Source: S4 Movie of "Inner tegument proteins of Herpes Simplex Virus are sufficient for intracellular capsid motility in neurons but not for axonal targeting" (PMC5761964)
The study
The authors infect Vero epithelial cells and cultured sensory neurons from adult mice with HSV-1 mutants lacking pUL36, pUL37 (inner tegument proteins) or pUL20 (a viral membrane protein), and compare how capsids behave inside the cells.

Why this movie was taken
It is the ΔUL20 member of a set of four Vero cell movies (parental virus, ΔUL36, ΔUL37, ΔUL20). Cells were infected with HSV1(17+)Lox-CheVP26-ΔUL20 (10 pfu/cell), which makes no pUL20 and carries mCherry on the capsid protein VP26. Single panel, confocal, mCherry channel only, inverted, so fluorescence is dark on a light background. Coloured lines are automatic tracks of individual capsids; an open circle marks the front of each track. No meaning is given for the different colours. Nuclear capsid fluorescence was removed before tracking. Filmed between 8 and 10 h after infection, five images per second for 48 s; the printed clock runs from 0.0 to 47.8 s. Scale bar 5 µm.

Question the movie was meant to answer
How do capsids move in the cytoplasm of epithelial cells when the virus lacks pUL20?

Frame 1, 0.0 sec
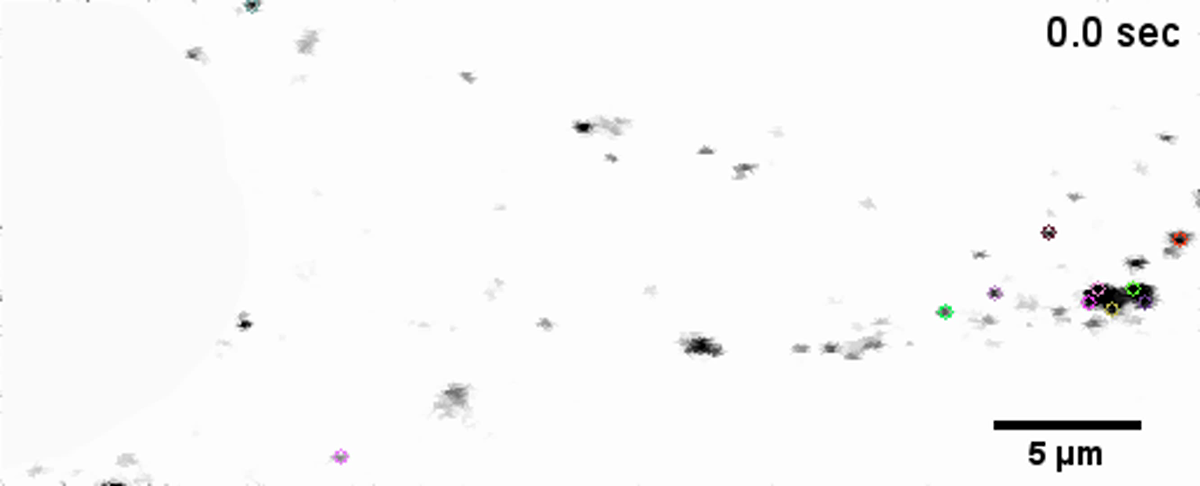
Newly made HSV-1 capsids are spread through the cytoplasm of a Vero cell 8 to 10 h after infection, each visible through mCherry on its VP26. Capsids assemble in the nucleus, here the blanked rounded region, and cross the nuclear envelope into the cytoplasm. There the inner tegument proteins pUL36 and pUL37 coat them; capsids exposing inner tegument bind dynein and kinesins in cell-free work (PMC2900298), which would carry them to membranes for wrapping into enveloped virions. pUL20, a membrane protein that works with glycoprotein K, is required for that wrapping (PMC5105669). This mutant lacks pUL20 but should still make both tegument proteins, so the movie asks whether capsids can travel when the membrane step is impaired.

Capsids have already left the nucleus, since spots lie from the nuclear rim to about 30 µm away. Small, faint spots are probably single capsids or small groups, while a dense patch over 2 µm long, far from the nucleus, must hold many, and the tracker marks several objects within it. Epithelial cells form dispersed, peripheral HSV-1 assembly sites (PMC11265375), and the parental virus also builds a large peripheral capsid mass, so this patch need not come from missing pUL20; one label cannot say what holds it. The tracks are only starting points, so nothing yet shows which capsids move.

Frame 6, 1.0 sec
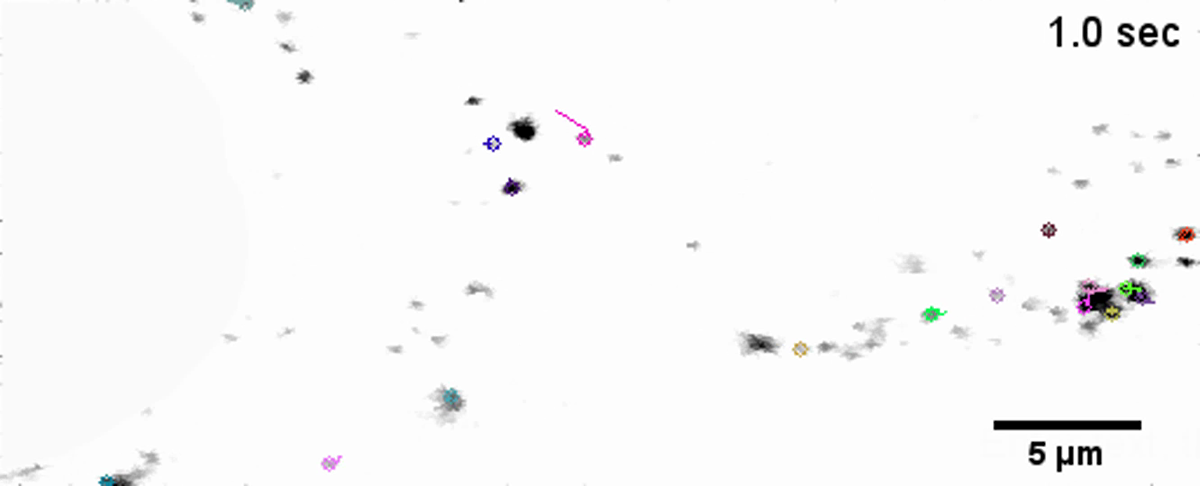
Some capsid groups are already travelling without pUL20, and in opposite directions. One elongated cluster in mid-cytoplasm advances about 2 µm away from the nucleus in 1 s, closing on a line of smaller spots that leads to the distant dense patch. A second bright cluster covers a similar distance toward the nucleus, mostly between 0.2 and 0.6 s at roughly 4 µm/s, then slows. Such fast, one-way runs by large objects fit motor transport better than diffusion, probably kinesin outward and dynein inward along microtubules. Each cluster moves as a unit, so its capsids may share a membrane carrier or be stuck together.

The dense patch stays in place and its tracks barely lengthen, as expected if its capsids are held there. Most tracked spots also shift only a few tenths of a micrometre. The one long track near the inward-moving cluster is probably a linking error, because a spot already lay at its far end before the apparent jump.

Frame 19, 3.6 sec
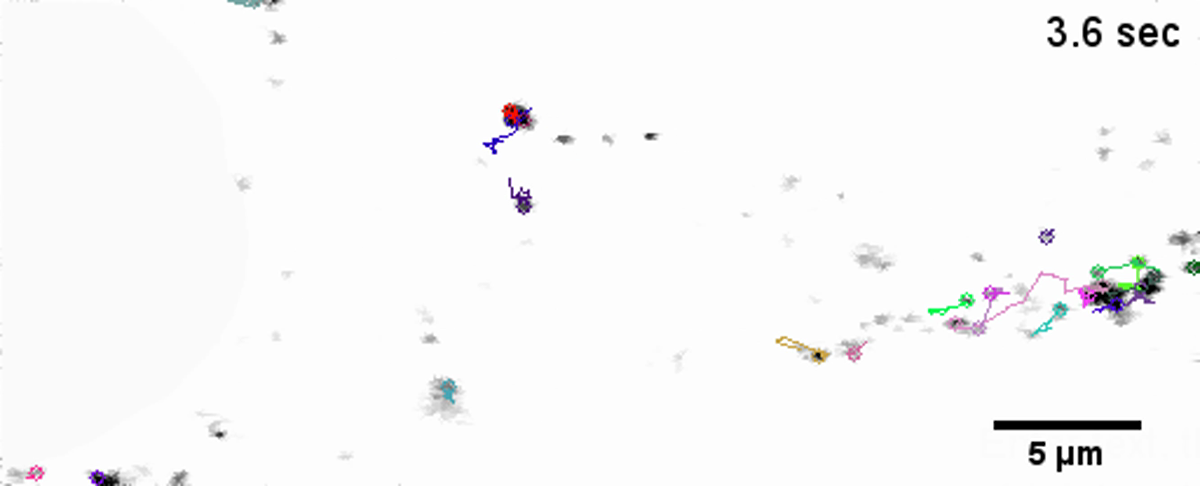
Both travelling capsid clusters now reverse, so without pUL20 a cargo can still run either way. The cluster heading for the nucleus advances another 2 µm by 2.0 s, then turns with hardly a pause and runs back outward about 2.4 µm by 3.0 s, fastest at about 3 µm/s. The mid-cytoplasm cluster stops its outward run near 1.4 s and returns about 2.5 µm toward the nucleus between 1.8 and 2.8 s, then fades, probably leaving the focal plane. Each cargo probably carries opposing motors, such as kinesin and dynein, or has switched microtubules; the motors themselves are unlabelled. The tracker missed the second reversal, hopping onto that cluster and then back to a separate outer spot.

The dense patch stays put. One track runs about 4.5 µm from it toward the nucleus at roughly 2 µm/s, perhaps a capsid escaping, but its faint spot crosses a crowded region, so mislinking remains possible.

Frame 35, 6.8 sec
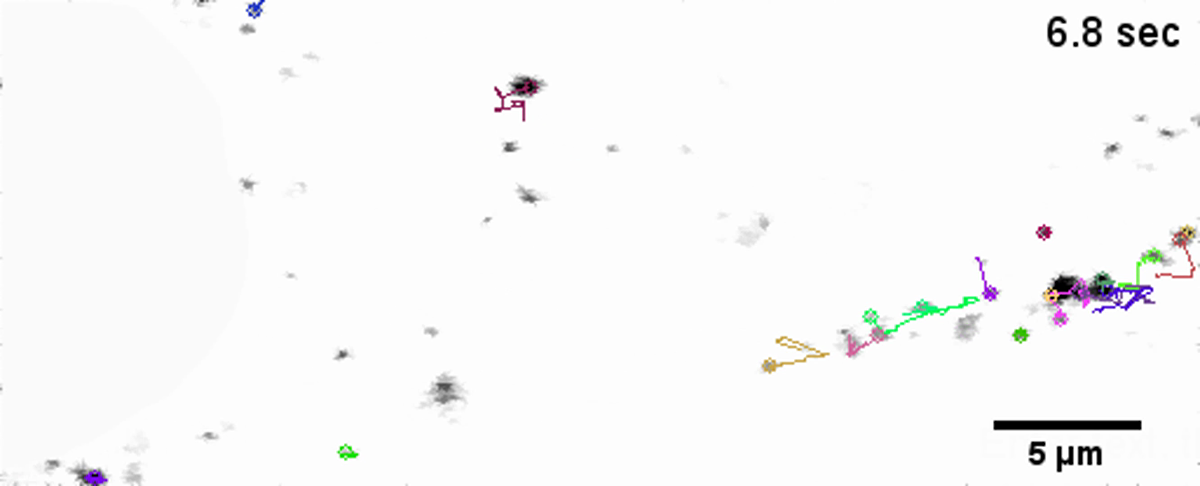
The large capsid accumulation now comes apart and shifts, so its capsids are not all locked together. A dark outer lobe, about a third of its signal, pulls outward until 4.6 s, narrows at 4.8 s and is gone by 5.0 s, when a dark group sits further out at the edge of view. It probably ran on toward the cell periphery, although it could have left focus. What remains moves about 0.9 µm closer to the nucleus by 6.8 s. Loosely joined groups, perhaps on a shared membrane, could be separated by opposing motors this way.

Beside it, a tracked spot that had been moving outward reverses after about 4.6 s and covers nearly 4 µm toward the nucleus at 2 µm/s or a little more, retracing its path and continuing past its start. This fits motor-driven return along the same microtubule or bundle, probably by dynein. The cluster nearer the nucleus only shuttles, about 0.7 µm inward and then over 1 µm outward.

Several other groups, including the diffuse one below the shuttling cluster, hardly move, so mobile and stationary capsids coexist without pUL20.

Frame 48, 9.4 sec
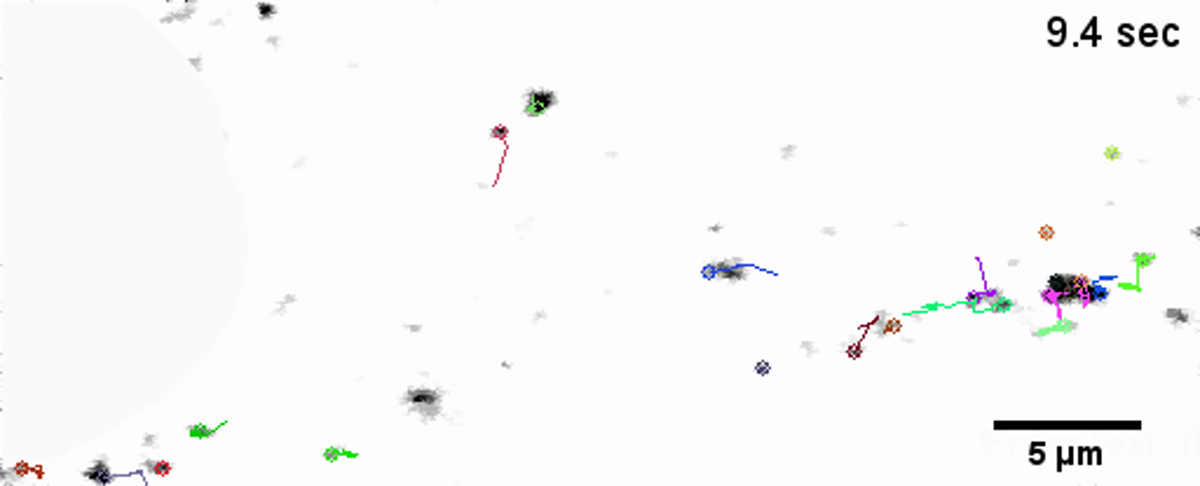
Capsid groups that had seemed parked now start moving, so without pUL20 a halt can be a pause rather than a permanent arrest. The faint mid-cytoplasm cluster drifts about 1.3 µm outward until 8.6 s, then reverses and runs about 2 µm toward the nucleus by 9.4 s, reaching roughly 4 µm/s. The diffuse cluster described as hardly moving also shifts nearly 1 µm inward after 8.6 s. Both are consistent with dynein taking over, or with opposing motors changing balance.

Traffic near the large accumulation runs both ways. One tracked spot crosses about 4 µm toward the nucleus between 7.2 and 8.6 s, at close to 3 µm/s, and reaches the accumulation. On its nucleus-facing side, another spot travels about 2.7 µm outward along the line used earlier for inward movement, suggesting a shared microtubule bundle. The accumulation itself stays nearly in place.

The shuttling cluster fades and darkens again close by, probably a focus change rather than loss of capsids.

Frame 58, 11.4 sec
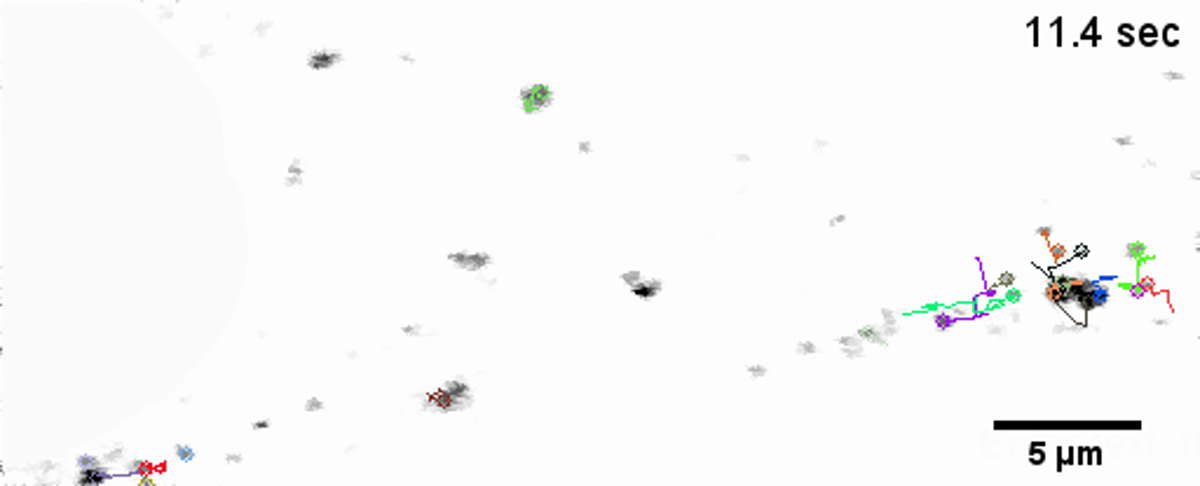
Capsids now run in opposite directions along what looks like one path near the nucleus, so without pUL20 both inward and outward transport stay fast. A spot beside the shuttling cluster travels about 4.5 µm, mostly along a gently curved line, in 1.4 s, at roughly 3 µm/s. Coming the other way, a dark capsid group moves about 3 µm outward by 10.4 s on nearly the same line, and a second follows at a similar speed. This supports a shared microtubule bundle, with dynein probably driving one direction and kinesin the other. Where the first two meet, near 10.8 s, the tracker could confuse them, so their later fates are uncertain.

The mid-cytoplasm cluster continues about 2.5 µm inward, slowing until it nearly stops at 10.2 s as two adjoining lobes, so it probably holds several linked capsids. The diffuse cluster shifts about 0.7 µm back outward after 10.8 s, while the shuttling cluster and the large accumulation stay nearly in place: pauses and runs continue side by side.

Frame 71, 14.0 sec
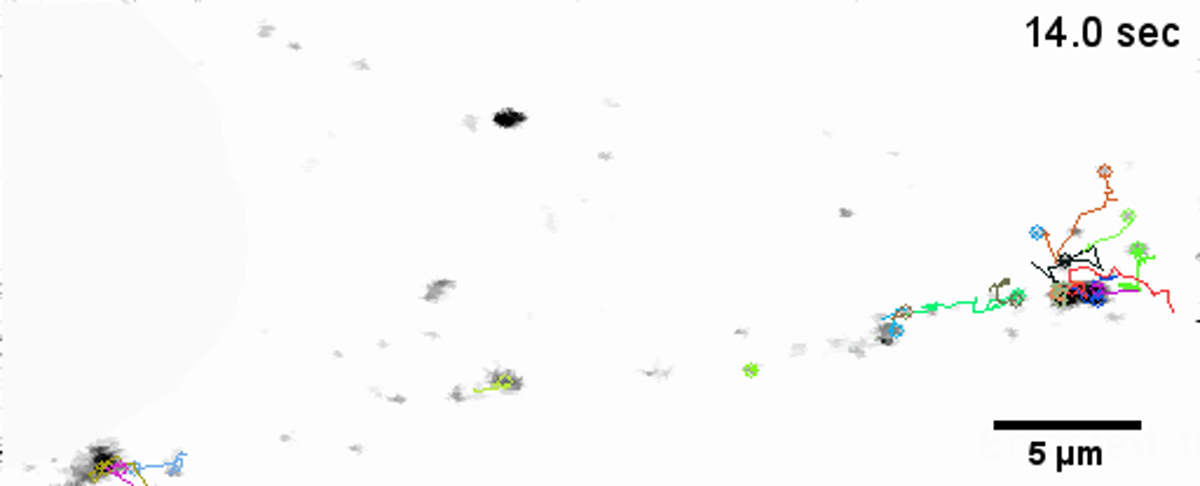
The mid-cytoplasm capsid cluster, nearly stopped at the last note, resumes travel and changes route, so without pUL20 a cargo is not bound to one track. It runs about 2.6 µm toward the nucleus by 12.8 s, then turns sharply sideways, covers roughly another 2 µm at 2 to 3 µm/s, and fades by 14.0 s, probably leaving focus. It could have switched to a crossing microtubule or followed a bent one; no microtubules are labelled.

Neighbouring groups move independently, which argues against drift of the whole cell. The diffuse cluster creeps about 2 µm outward, while a fainter group between it and the shuttling cluster edges outward, then turns back about 1.7 µm inward after 12.6 s. The shuttling cluster itself waits until 13.6 s, then jumps about 1.2 µm inward in 0.4 s.

On the nuclear side of the large accumulation, a spot runs about 1.8 µm inward and joins the line of slow spots near 12.4 s. Signal there more than doubles and stays up, so capsids can arrive and stop. The nuclear-rim cluster also roughly doubles its signal by 13.0 s, by gathering capsids or by more of it entering view. The large accumulation stays in place.

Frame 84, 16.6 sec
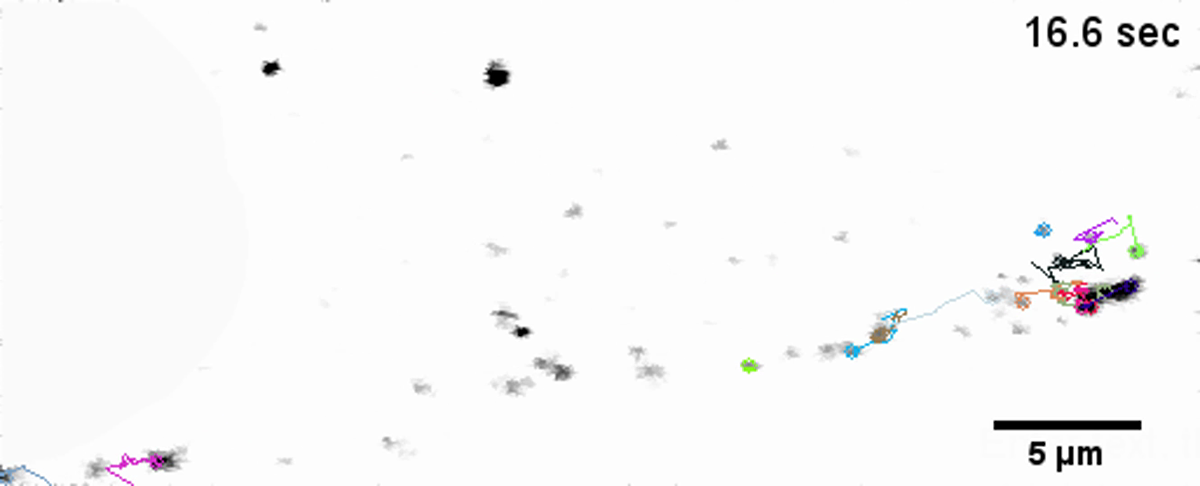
Without pUL20, capsid groups still run fast, reverse, and now appear to meet and travel together. The shuttling cluster, now dark and untracked, moves about 2.7 µm outward by 14.8 s, at first over 4 µm/s, then swings back roughly 3.5 µm toward the nucleus at up to 4 µm/s and stalls after 16.2 s. It returns along a diverging line, consistent with a change of microtubule. Its fading and darkening along the way probably reflects focus rather than capsid number.

Nearby, two fainter groups converge by 15.2 s. Soon after, two dark spots leave that place one behind the other, covering about 2 µm sideways between 15.8 and 16.6 s. They probably share a carrier or a microtubule, though which spots came from which group is unclear.

The large accumulation stretches after 15.8 s, its outer lobe pulling about 1.2 µm outward while its inner part stays. That supports loosely linked capsids under uneven motor pull rather than whole-compartment drift. By the nuclear rim, a cluster creeps about 2 µm outward, leaving fainter material behind.

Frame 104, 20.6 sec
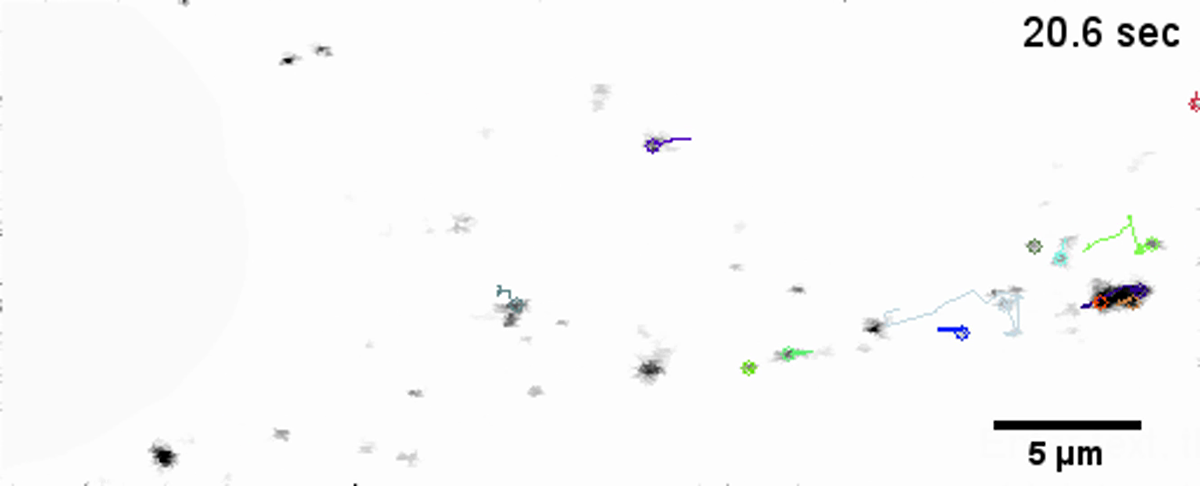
Linked capsid groups reverse together, so without pUL20 capsids can share a cargo through a change of direction. The two dark mid-cytoplasm spots go about 1 µm further outward by 17.2 s, then appear to run back roughly 2 µm in 0.8 s along a different line. They keep their order and their spacing of about 0.8 µm, then almost stop after 18.2 s. Two independent cargos would rarely match so well, which supports the shared carrier suggested earlier, although a common microtubule is still possible.

The shuttling cluster barely moves until 18.0 s, then travels about 3 µm outward at 1 to 2 µm/s with one short backward step near 19.2 s, fading and darkening on the way as if changing focus. Nearby, a small spot runs inward at about 2 µm/s on its own path, so outward and inward motors, probably kinesin and dynein, act at the same time.

The stretched large accumulation becomes compact again as its inner edge seems to follow the outer lobe, consistent with loosely linked capsids. The cluster at the nuclear rim creeps out and back by nearly 1 µm.

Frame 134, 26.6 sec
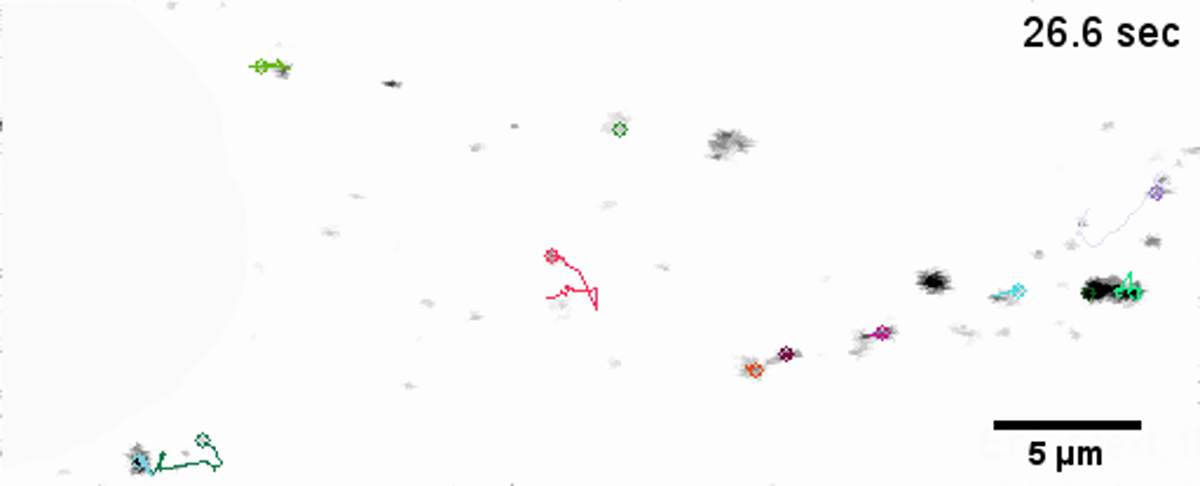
Capsid groups that meet can part again, so without pUL20 sharing a place does not commit them to one carrier. In upper mid-cytoplasm, the shuttling cluster, fading as it moves outward, meets the tracked cluster coming inward at about 22.4 s. Two groups then separate: one goes about 3.5 µm inward and the other about 2.5 µm outward by 24.6 s. Opposing dynein and kinesin runs would explain this, but identities are lost at the meeting, so the two may have passed each other, turned back or exchanged capsids. The inward group then starts back outward.

On the nuclear side of the large accumulation, a diffuse group travels about 2.8 µm inward between 23.6 and 25.6 s, then turns back about 0.7 µm. It darkens as it returns, probably because it enters focus, although capsids joining it is possible. Nearby, a small spot bends around and runs nearly 3 µm outward, bypassing the accumulation, which stays in place. The paired-spot cargo of the last note moves about 2 µm outward, halts after 23.6 s and fades.

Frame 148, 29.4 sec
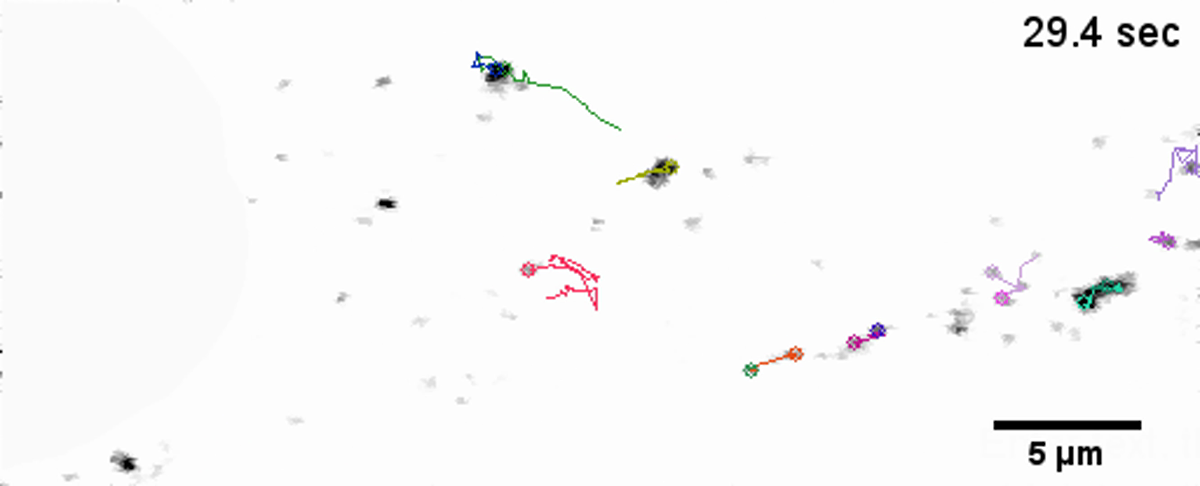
Two large capsid cargos in upper mid-cytoplasm run toward the nucleus together and then turn back, so sustained inward transport still works without pUL20. The tracked cluster nearer the nucleus covers almost 4 µm along a gently bent path by 27.6 s, nearly stops, advances another micrometre by 28.4 s, then slips about 0.5 µm back. Its neighbour travels a similar distance at about 2 µm/s and, after 28.4 s, returns about 1.5 µm along the same line. Dynein probably drives the inward runs, and retracing fits kinesin taking over on the same microtubule. A fainter tracked spot reverses the other way, first moving about 1.6 µm outward, then over 2 µm inward.

The group that darkened beside the large accumulation fades within 0.4 s, favouring focus change over added capsids. The accumulation only tilts slightly, and the nuclear-rim cluster barely moves. In the line of slow spots between these regions, an apparent 1.7 µm track jump joins two already occupied positions, so it is probably a linking error.

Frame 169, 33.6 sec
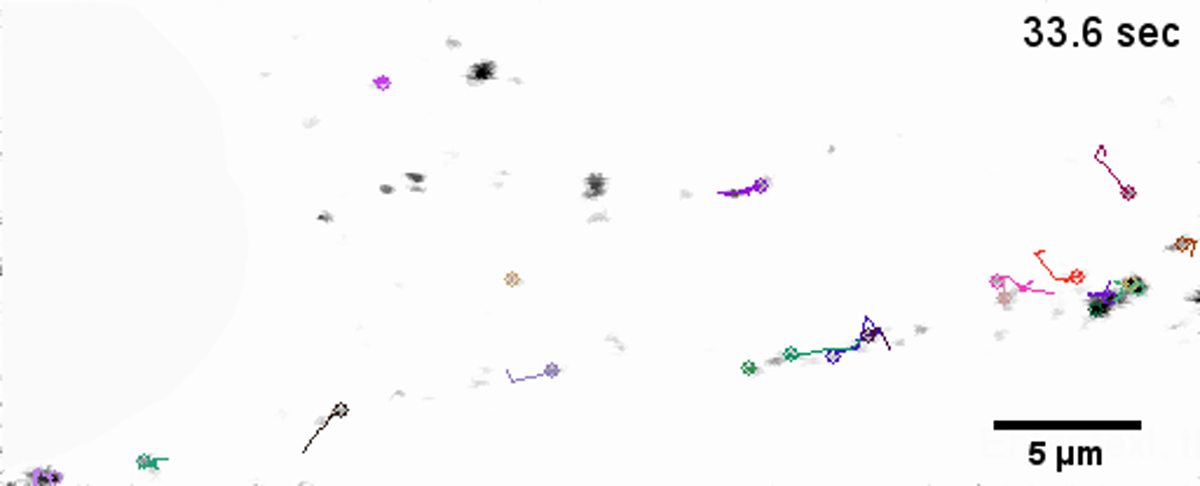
Without pUL20, the nuclear-rim capsid group that had mostly crept now makes a real run, so its slowness was a pause rather than lasting arrest. It barely moves until 30.8 s, then covers about 2.5 µm along the nuclear border by 32.2 s, at nearly 2 µm/s, and stops. This suggests motors on a microtubule curving round the nucleus; the path is neither clearly inward nor outward.

In mid-cytoplasm, a large cluster moves about 1 µm outward by 30.8 s, returns 2.5 µm toward the nucleus in 0.8 s, then slows sharply. A smaller spot just outside it also goes out and back, but their spacing widens, favouring a shared microtubule over one rigid carrier. The cluster's neighbour nearer the nucleus, having finished its inward run, stays nearly parked.

Two small spots approach the large accumulation from different sides, by about 1.6 µm each. Neither visibly joins it, and it only changes shape slightly, so a role as a collecting site remains a guess.

